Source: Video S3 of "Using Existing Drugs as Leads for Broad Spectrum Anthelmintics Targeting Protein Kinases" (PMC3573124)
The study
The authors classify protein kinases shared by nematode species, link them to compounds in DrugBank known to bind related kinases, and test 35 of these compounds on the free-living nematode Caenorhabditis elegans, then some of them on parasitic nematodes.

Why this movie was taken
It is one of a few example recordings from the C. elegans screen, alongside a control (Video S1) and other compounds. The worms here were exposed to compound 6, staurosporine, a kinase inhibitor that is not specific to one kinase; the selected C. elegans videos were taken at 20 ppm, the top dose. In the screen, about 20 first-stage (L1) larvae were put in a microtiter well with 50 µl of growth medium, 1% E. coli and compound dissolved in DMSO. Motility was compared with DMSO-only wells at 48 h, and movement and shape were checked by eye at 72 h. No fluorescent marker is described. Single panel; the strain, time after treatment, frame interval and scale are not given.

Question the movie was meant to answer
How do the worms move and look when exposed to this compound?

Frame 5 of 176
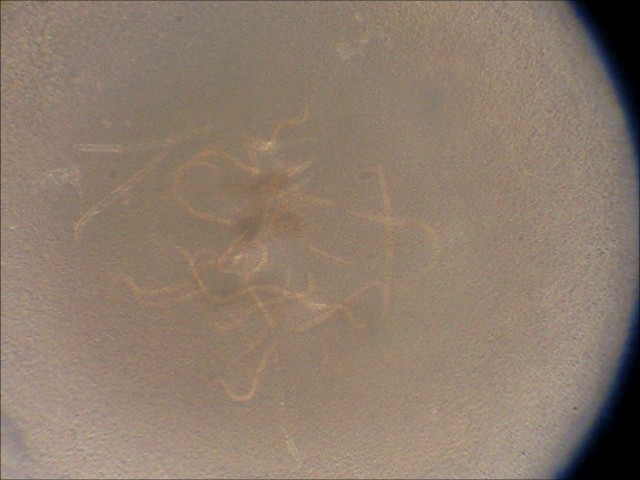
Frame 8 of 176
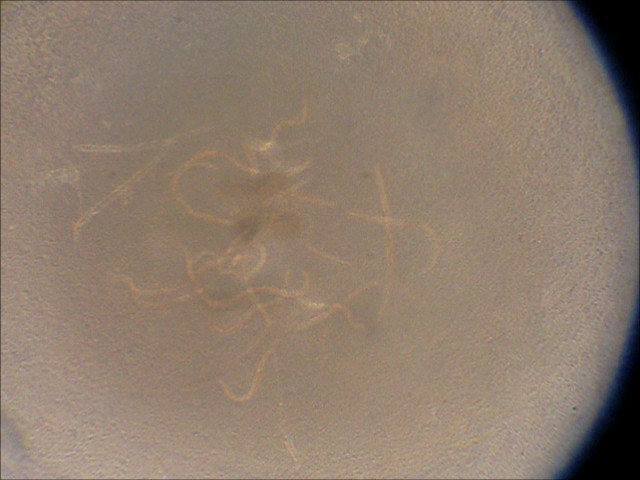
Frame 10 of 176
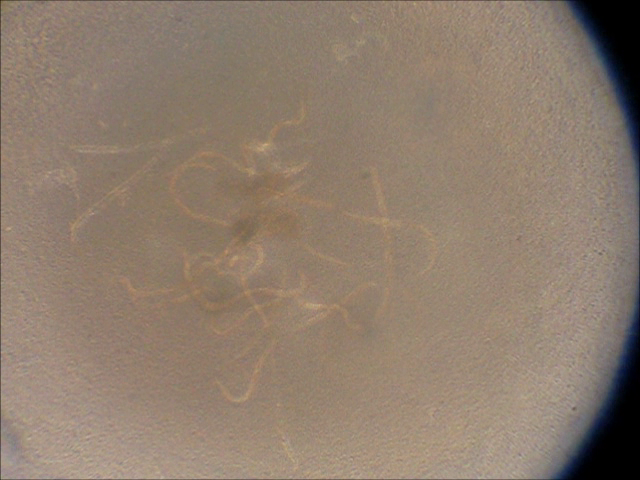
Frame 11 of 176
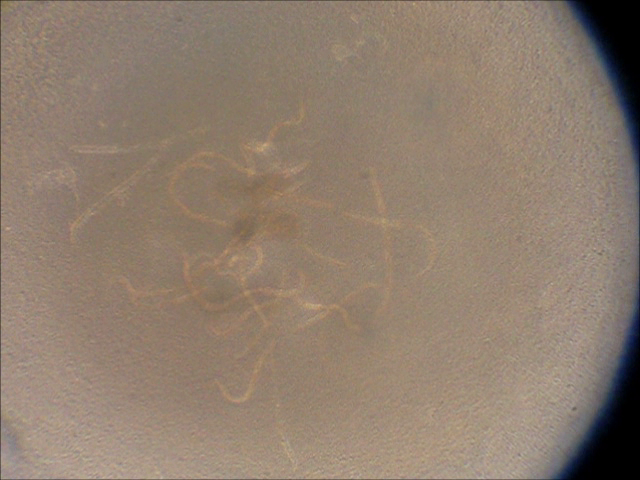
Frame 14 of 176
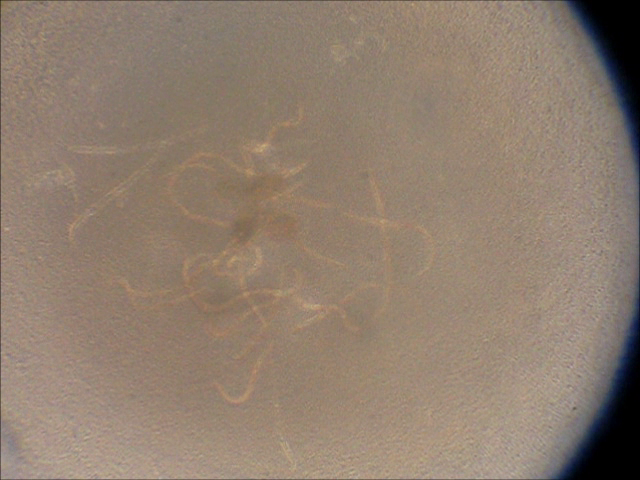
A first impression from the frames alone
Moving worms re-bend toward the side they had relaxed from, with almost no opposite stroke. Seen: the long worm bows twice the same way, the hooked worm opens and then re-curls the same way, and the arc's descending worm uncurls and then bends again the same way. The ring worm deepens one bend to near closure. Known: swimming requires dorsal and ventral muscle to alternate. Inference: beyond general slowing, the drug may bias output to one side, for example through weak cross-inhibition or unequal excitation. If every worm favours the same anatomical side, that would be more specific than sluggishness. The ring worm's mid-body did change curvature sign once, so switching is not abolished everywhere.

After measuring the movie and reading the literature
Drugged worms' one-sided re-bending is not drug-specific
In the staurosporine well, two of four named worms partly straighten and bend back the same way and one reverses its bend; a worm in another drug and an untreated worm also re-bend the same way, so the clip is better read as very slow movement than as a one-sided motor fault.

A swimming nematode alternates dorsal and ventral bends. The first reader saw staurosporine-treated worms relax and bend again the same way, and suggested the drug biases output to one side. The decisive test, which anatomical side bends, cannot be run: no ventral landmark, head or tail is visible, and the frame interval is unknown.

The observation holds for two of four named worms. After removing an early drift of about 9 px, the hooked worm opens from 120 to about 56 degrees and re-curls by 12-15 degrees, above the 1.5 degree scatter. The arc's descending worm bends again by about 30 degrees at its lower end after frame 147. The long worm has one clear bow, at frames 52-70; the earlier one is not established. The ring worm contradicts the title: a mid-body hump of +39 degrees at frame 3 has become -41 degrees by frame 43. A fifth worm, the upper one of the arc, holds both bend signs at once.

The comparison movies show that same-side re-bending is not particular to staurosporine. With compound 8 (S4), one worm end relaxes from about 75 degrees to near zero and curls again the same way. In the control, one worm followed at four-frame steps is curled at 84-88, straighter at 92-96 and curled the same way at 100-104. That is one worm in each of two of the three other C. elegans movies; S2 was too crowded to score.

One result points the other way. The control worm then makes a full opposite bend at 112-120, whereas the hooked worm and the descending worm's lower end make none in 176 frames. Slowness would produce this: posture maps 80 frames apart correlate at 0.78 here, against 0.24, 0.42 and 0.27 in control, S2 and S4, though poor contrast affects that index. A bias is therefore not excluded in those two worms.

My reading, as inference, is very slow, shallow bending in tangled worms, recorded for too few cycles to judge sidedness. Mechanical constraint by the clump may contribute and was not tested.

The nearest paper opened, on AS motor neurons, shows true one-sided output with known body sides; another shows that impaired GABA transmission lowers undulation frequency. Neither mechanism is shown here. The source paper reports the motility loss (EC50 0.7 uM, Table 1), although its 72 h phenotype column is negative for staurosporine; Figure 4 gives only structures. Nothing new remains beyond the slowing.

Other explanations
1. Drug-induced dorsal/ventral imbalance or weak cross-inhibition (~4%). For: 2 of 4 named worms re-bend one way with no full opposite stroke, unlike the control worm, which also reverses. Against: 1 of 4 reverses, a fifth holds both signs, one S4 and one control worm also re-bend one way. Untested: body side.
2. Mechanical constraint by the tangle and debris, with free ends returning towards a pinned shape (~8%). For: the moving worms touch or lie by the clump. Against: bends change shape locally. Not tested.
3. Drift, roll about the long axis or out-of-plane change (~3% as the whole account). Drift was removed for the hooked and descending worms; roll and projection are untested.

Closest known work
Nearest: PMC6173582 (opened, passages): driving AS motor neurons gives a dorsal bias and silencing them a ventral bias with loss of the wave. Same: one-sided output. Different: body sides known, genetic manipulation; here sides are unknown and both signs occur.
PMC7986531 (opened, passages): impaired GABA transmission lowers undulation frequency in crawling and swimming. Same: slowing. Different: no staurosporine.
PMC8560089 (opened, passages): bending is slower than straightening in a normal cycle; timing, not sidedness.
PMC2834598 (opened, opening passages only): swimming alternates with quiescence, with phosphatase and kinase genes modulating it; no staurosporine seen.
PMC8080662 (opened, a check, no keyword match): kinase-inhibitor screen in C. elegans.
Searches 20-23, 28, 29 and 35 returned no paper on staurosporine and one-sided bending. Nothing is left as new once the bias reading is dropped.

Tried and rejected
Automatic tracing of the descending worm failed at frames ~81-91 and once near 131; values discarded. Geodesic segmentation of S4 crashed. Quadratic fits to S4 had rms up to 11.7 px and were dropped. S4 waypoint traces cut corners and were redone without midpoints; some still cut corners or hook at the upper end (e.g. 141, 151), so only direction is used. Long-worm lower rows jump to other objects. Control worm identity across frames 67-122, left open before, was checked at 4-frame steps and is continuous by eye. S5 and S7 are too small. Slow movement was not converted to cycles per minute because the frame interval is not given.

